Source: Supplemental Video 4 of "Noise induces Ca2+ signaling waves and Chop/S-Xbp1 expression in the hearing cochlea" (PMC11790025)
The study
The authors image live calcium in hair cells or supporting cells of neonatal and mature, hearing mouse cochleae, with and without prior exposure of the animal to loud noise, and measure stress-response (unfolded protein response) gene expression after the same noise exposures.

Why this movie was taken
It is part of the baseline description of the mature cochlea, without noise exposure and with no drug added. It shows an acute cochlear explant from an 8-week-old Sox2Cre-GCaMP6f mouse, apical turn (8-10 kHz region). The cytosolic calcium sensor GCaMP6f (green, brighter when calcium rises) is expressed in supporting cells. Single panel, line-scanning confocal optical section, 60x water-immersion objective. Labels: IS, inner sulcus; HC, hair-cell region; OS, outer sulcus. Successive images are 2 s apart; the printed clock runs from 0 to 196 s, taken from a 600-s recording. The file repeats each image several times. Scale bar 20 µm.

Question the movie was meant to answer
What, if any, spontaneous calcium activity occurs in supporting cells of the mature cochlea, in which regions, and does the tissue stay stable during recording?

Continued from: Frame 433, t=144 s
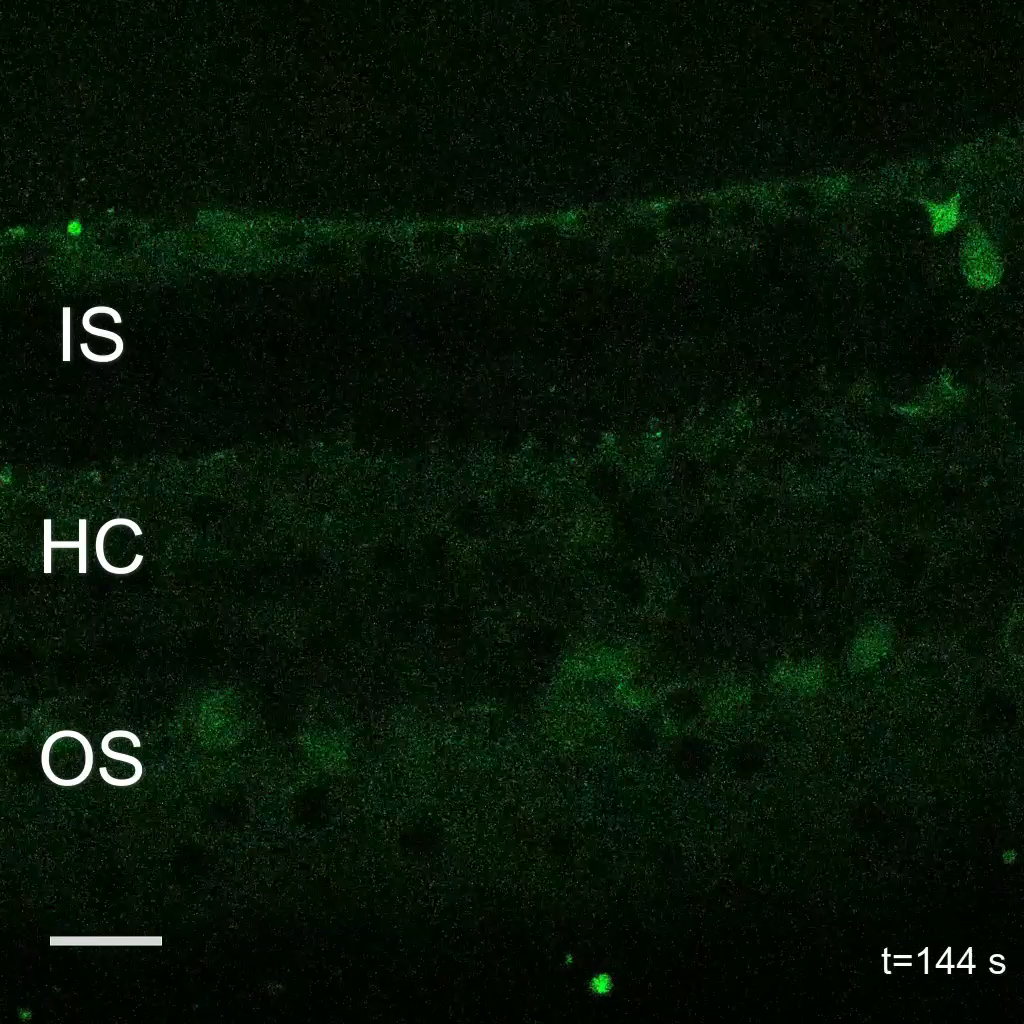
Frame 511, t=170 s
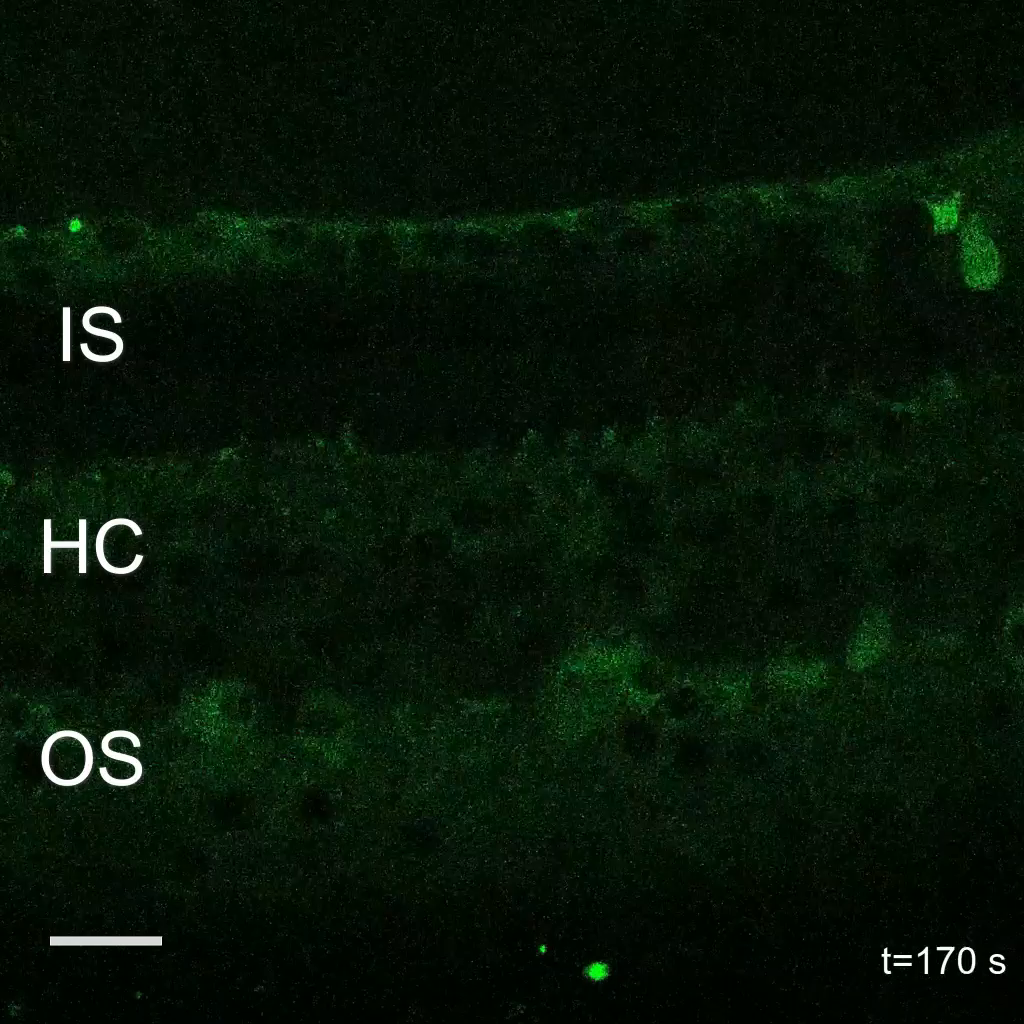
The supporting cells remain without a spreading calcium wave at 170 s, but the curved profile at the medial edge of the hair-cell region, probably part of an inner border or phalangeal cell, reaches its brightest point in this interval. It dips slightly at 148 s, stays distinct through 160 s, jumps to a peak at 162 s and loses more than half its signal by 166 s, when only a faint trace is left.

The fall fits tissue movement. Between 164 and 166 s the whole epithelium shifts abruptly: one outer sulcus cell changes from a filled disc to cytoplasm beside a dark nucleus, and another opens around its nucleus. A calcium fall in one cell would not reshape distant cells, so a thin cytoplasmic fold leaving the section explains it best. The peak is less certain, because from 160 to 162 s the profile brightens by more than distant tissue changes would predict. A brief calcium rise in that one cell, or local motion of a thin fold, could account for it, and its signal never reaches its neighbours.

The bright inner sulcus pair stays bright; its star-shaped part looks blockier and separates from the oval body, as it has before with depth. Inner sulcus cells still exclude sensor from their nuclei.

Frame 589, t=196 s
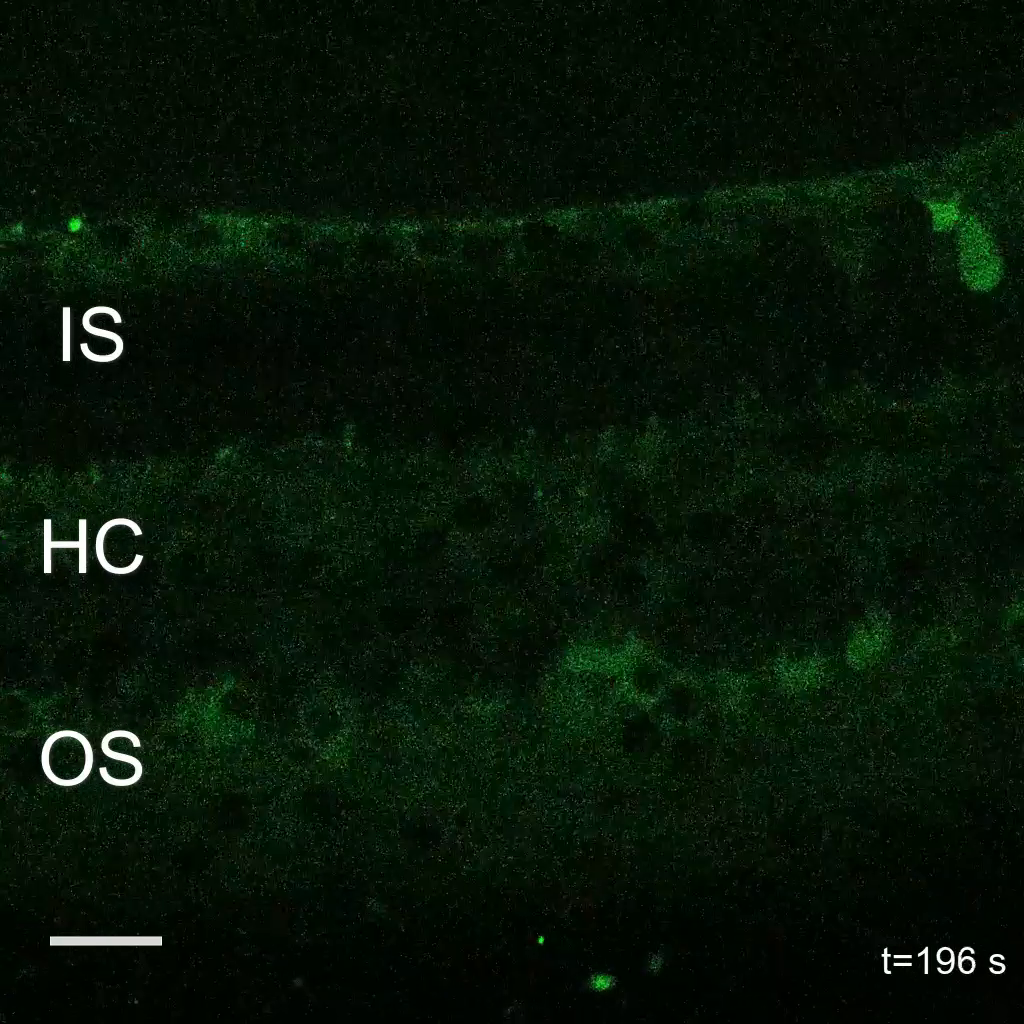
The supporting cells reach 196 s without a GCaMP6f wave spreading in any region, so the mature network, left unstimulated, appears to hold cytosolic calcium near rest. Rare events remain possible, since this is about a third of the 600-s recording, and small signals could be lost in the noise.

The curved profile at the medial edge of the hair-cell region sharpens at 174 s, weakens by 178 s, returns around 186 s and is almost gone by 196 s. Meanwhile, outer sulcus cells lose and regain cytoplasmic rings around dark nuclei; several are clear at 196 s. Repeated focus movement explains these late changes best, though small calcium rises in that one cell are not fully excluded.

The bright inner sulcus pair persists, so a brief transient is very unlikely. Its oval body ends about a third dimmer than at the start, but ordinary inner sulcus cells have dimmed about as much, so the loss is probably mostly bleaching and depth change. Brightness alone cannot separate calcium overload from high sensor content. Elsewhere cells keep their arrangement and exclude sensor from their nuclei, so the tissue looks structurally stable despite small depth shifts and about 3 µm of sideways drift.

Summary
Mature supporting cells keep cytosolic calcium low by pumping it out and into the ER; in neonatal cochleae, ATP released through connexin hemichannels opens those ER stores through P2Y receptors and IP3, driving waves. No such wave crossed the inner sulcus, hair-cell region or outer sulcus between 0 and 196 s, whereas waves over many cells stand out plainly in this study's neonatal and noise-exposed movies. GCaMP6f signal fell slowly, by about a third in the inner sulcus and a quarter in the outer sulcus row, while the lateral outer sulcus did not dim. Bleaching plus a change of depth fits this best; falling resting calcium is not excluded.

Most faster changes followed tissue movement. Outer sulcus nuclei came and went as the section shifted, and cells drifted about 3 µm sideways. A curved profile at the medial edge of the hair-cell region appeared faintly near 80, 88 and 120 s, was distinct from 138 to 164 s with a peak at 162 s, collapsed by 166 s as the whole tissue shifted, and was almost gone by 196 s. Movement explains most of this, though the peak exceeds what distant tissue predicts. One bright inner sulcus cell or pair stayed bright throughout; its neighbours stayed dim, with dark nuclei.

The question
This movie answers the question partly. It shows no spontaneous wave in any region, and no single-cell transient that can be firmly separated from movement; the 0, 44, 102 and 196 s frames show the quiet layout. The only candidate is at the medial edge of the hair-cell region, visible at 144 s and brightest at 162 s. Small or local signals could be hidden by noise and depth shifts, and two-thirds of the 600-s recording is not shown. Slow, ATP-independent waves reported in other adult explants recur only about every 10 min (PMC6312409), so a window of this length could miss them. The tissue stays structurally stable, without visible swelling or detachment, but not fixed in position. Motion-corrected traces from each cell over the full recording would be needed to exclude weak or rare activity.

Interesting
1. The bright inner sulcus cell or pair may carry calcium overload from injury, or excess sensor. That it is unusual is fairly certain; the cause is not. In the noise-exposed movie, a similarly filled outer sulcus cell fades over about 80 s, whereas this one dims only about as much as ordinary cells. A viability dye, with a calcium-insensitive reference protein, would separate the causes. Dye transfer would test whether it has uncoupled from its quiet neighbours.

2. The curved profile, probably part of an inner border or phalangeal cell, could be a thin fold moving through focus or local calcium rises. I favour movement for its repeated comings and goings, with moderate confidence, but am less sure about the 162 s peak. In live mice, calcium transients confined to single supporting cells near inner hair cells have been seen at P14, after waves had almost ceased (PMC11695946). Fast z-stacks with a reference label would decide, and blocking P2Y receptors would test whether any true rises need ATP.

3. A few outer sulcus cells stay brighter than their neighbours, for example at 44 and 196 s. They could differ in resting calcium, sensor content or cell type. The difference is moderately certain because depth contributes; its cause is unknown. A ratiometric sensor, followed by cell-type staining of the same explant, would test this.

